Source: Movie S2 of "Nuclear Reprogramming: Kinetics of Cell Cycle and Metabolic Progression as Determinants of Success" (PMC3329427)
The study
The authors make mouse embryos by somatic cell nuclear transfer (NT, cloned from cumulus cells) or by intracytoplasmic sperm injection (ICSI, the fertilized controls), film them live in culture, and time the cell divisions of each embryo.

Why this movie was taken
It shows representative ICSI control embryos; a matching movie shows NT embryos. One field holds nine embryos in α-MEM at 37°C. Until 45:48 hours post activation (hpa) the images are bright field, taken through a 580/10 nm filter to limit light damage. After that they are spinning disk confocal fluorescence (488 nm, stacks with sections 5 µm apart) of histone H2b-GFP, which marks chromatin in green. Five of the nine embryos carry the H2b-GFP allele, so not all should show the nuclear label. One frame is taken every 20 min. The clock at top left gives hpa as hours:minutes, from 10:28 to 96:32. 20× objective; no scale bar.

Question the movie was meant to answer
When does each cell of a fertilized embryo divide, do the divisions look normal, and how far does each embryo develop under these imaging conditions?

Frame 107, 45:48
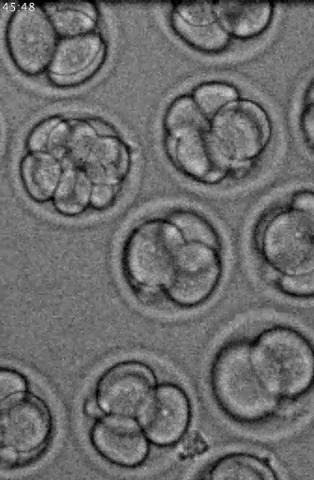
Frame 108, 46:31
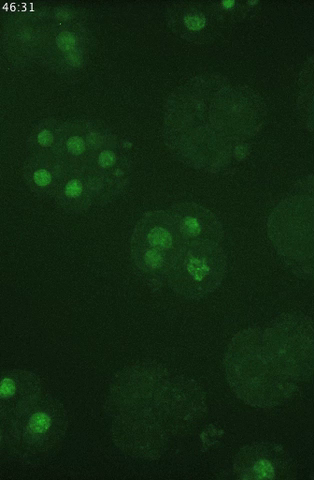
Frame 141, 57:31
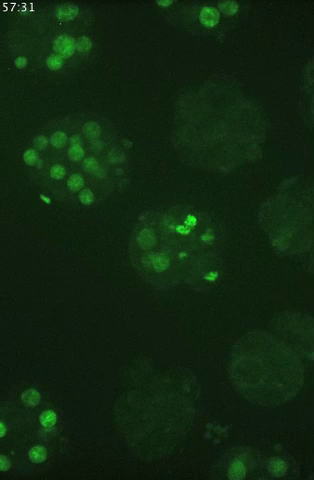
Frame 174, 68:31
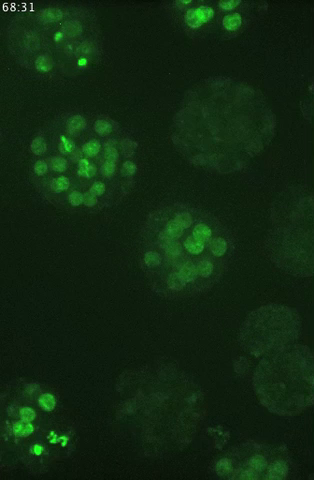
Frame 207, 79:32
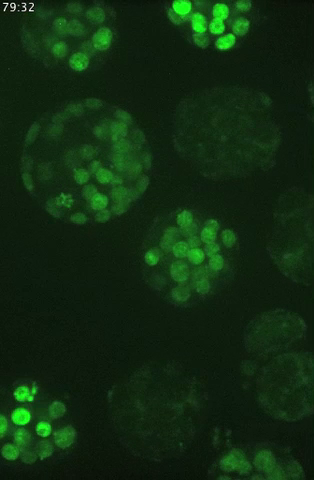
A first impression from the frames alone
Several cells of one control embryo stall in prometaphase together, then at least one resolves. Seen: by 66:51 about three cells of this embryo have scattered, condensed H2b-GFP chromosomes at the same time. One followed cell condenses at about 66:11, forms a plate at 69:31 and separates by 70:11, leaving small spots between the daughters. Comparable figures in neighbouring embryos usually separate within one to three frames. Inference: because several sibling cells are affected in one round, an embryo-wide cause is more likely than one bad chromosome in one cell. Candidates are weak spindle assembly, inherited centrosomal or cytoplasmic defects, DNA damage from the injected sperm, or light damage. Eventual alignment and division suggest delay followed by recovery, not permanent arrest. This embryo later forms no clear cavity, but the link is only a correlation in one embryo.

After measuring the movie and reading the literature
Slow chromosome alignment in three cells of one embryo
In one fertilized control mouse embryo, three cells in the same division round kept scattered, condensed chromosomes for about two to four hours instead of the usual hour or less, and the one that could be followed to the end then divided; one cell of a neighbour that became a blastocyst was also slow, for about two hours.

What could not be tested comes first. The file is a projection with chromatin label only. There are no z-stacks, spindle marker, checkpoint inhibition or low-light control, and I did not make a blind census of every mitosis. Cause and mechanism are therefore inference.

The observation itself holds. In the lower-left ICSI embryo, 3 of 5 fourth-round mitoses that I could score were slow; a sixth was too dim to time. The clearest cell condenses at 66:11, stays scattered to 69:11, forms a plate at 69:31 and has separated by 70:11: about four hours. Shape and texture measures change at onset, stay changed for ten frames and tighten at the plate. A second cell is condensed for at least 2 h 20 before leaving the field. A third takes roughly 1 h 40 to 2 h 40. All three overlap at frames 168-170, though entry is staggered. Only one of the three is clearly followed through anaphase, so "delay then recovery" is shown for one cell.

Several results limit the embryo-wide reading. Two mitoses of the same round were brisk, as were scored divisions of the previous round. Most neighbouring mitoses last one to three frames, as the reader said, but the upper-left embryo, a clear blastocyst, has one isolated six-frame mitosis. It may also have a much longer one at 177-196, though crowding leaves open several cells in turn. Slow mitosis is thus not confined to the lower-left embryo, while the cluster of three was secure only there. The link to its missing cavity stays a correlation in one embryo.

The best proximate reading is slow chromosome congression with the checkpoint holding anaphase. Mouse embryos can do this when tetraploid or poisoned, and normal mouse blastocyst mitosis lasts about 50 minutes. Upstream, light dose or sporadic error remains possible. Against light, the middle embryo is brisk in the same hours, the top-right embryo is brighter later without a clear cluster, and the secure slow neighbour belongs to a dim embryo. An inherited defect is still open. Tetraploidy is less likely because nuclei are not enlarged, on few references.

No opened movie of the paper (0 of 3) repeats the cluster; two show single abnormal NT cells that fail to divide. The paper tallies gross errors at the third cleavage and, where read, gives no mitosis duration; Figures 1 and 2 and Figure S3 do not show this. The nearest opened paper is PMC6811537. What is left as new is one cluster in one untreated embryo: real, modest, and of a known kind.

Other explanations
1. Embryo-wide inherited defect, about 0.3. For: 3 of 5 scored mitoses of one round in one embryo; this embryo forms no clear cavity by the end. Against: 2 of 5 brisk; earlier 4->8 mitoses brisk; a neighbour has one secure slow mitosis. A sperm centrosome is unlikely, since mouse blastomeres lack centrioles until about the 64-cell stage (PMC6811537). 
2. Tetraploid or aneuploid cells, about 0.2. For: tetraploidy prolongs mouse embryo mitosis (PMC6811537); fusion occurs in this study (Figure 1B). Against tetraploidy: pre-mitotic nuclear areas 272-311 px versus 294 and 388 px in two reference cells, but stage and focus differ and n is small. Aneuploidy untestable. 
3. Different cells mistaken for one: about 0.05 for C, higher for A, L and D. 
4. Dying cell: about 0.03 for C, not excluded for D. 
5. Imaging artefact: about 0.02; neighbouring nuclei in the same frames are smooth. 
These overlap with the proximate reading; upstream values do not exclude combinations.

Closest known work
Nearest opened: PMC6811537 (passages). Mouse 8- and 16-cell mitoses; tetraploidy lengthens NEBD-to-anaphase through the checkpoint, with alignment trouble. Same: long mitosis, later division, matching stage. Differs: induced tetraploids. Left as new: only that three cells of one untreated ICSI embryo did this in one round. 
PMC10965688 (opened, passages): zygotes and 2-cell; weak checkpoint, yet spindle poison prolongs mitosis. Differs: drug, earlier stage. 
PMC7618924 (opened, passages): mouse blastocyst mitosis about 50 min; misalignment in 4% of mouse cells. Differs: later stage, no clustered multi-hour delay in passages read. 
Not opened, abstract or opening only: PMC6972754 (mouse IVF, segregation errors compatible with development), PMC10620154 (light prolongs mitosis and delays alignment in human cells), PMC5632912 (oxidative stress delays prometaphase/metaphase in mouse zygotes), PMC5575289 (first mouse mitosis is prolonged).

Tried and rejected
Rejected: splice, background or focus change as the cause. Rejected: all cells of the embryo slow (155-157 brisk; 198-199 brisk). Rejected: slow mitosis confined to this embryo (upper-left cell 129-134). Not accepted as secure: a 6 h stall of one cell in the upper-left embryo at 177-196, because nuclei overlap. Rejected: bottom spot as cell C's lagging chromatin, it predates separation. Tetraploidy judged less likely, on few reference nuclei. Bright-field early cleavage shows no obvious defect, but only part of the embryo is in view. Not possible here: z-stacks, spindle or checkpoint label, low-light control. Not done: a complete blind census of mitosis lengths.

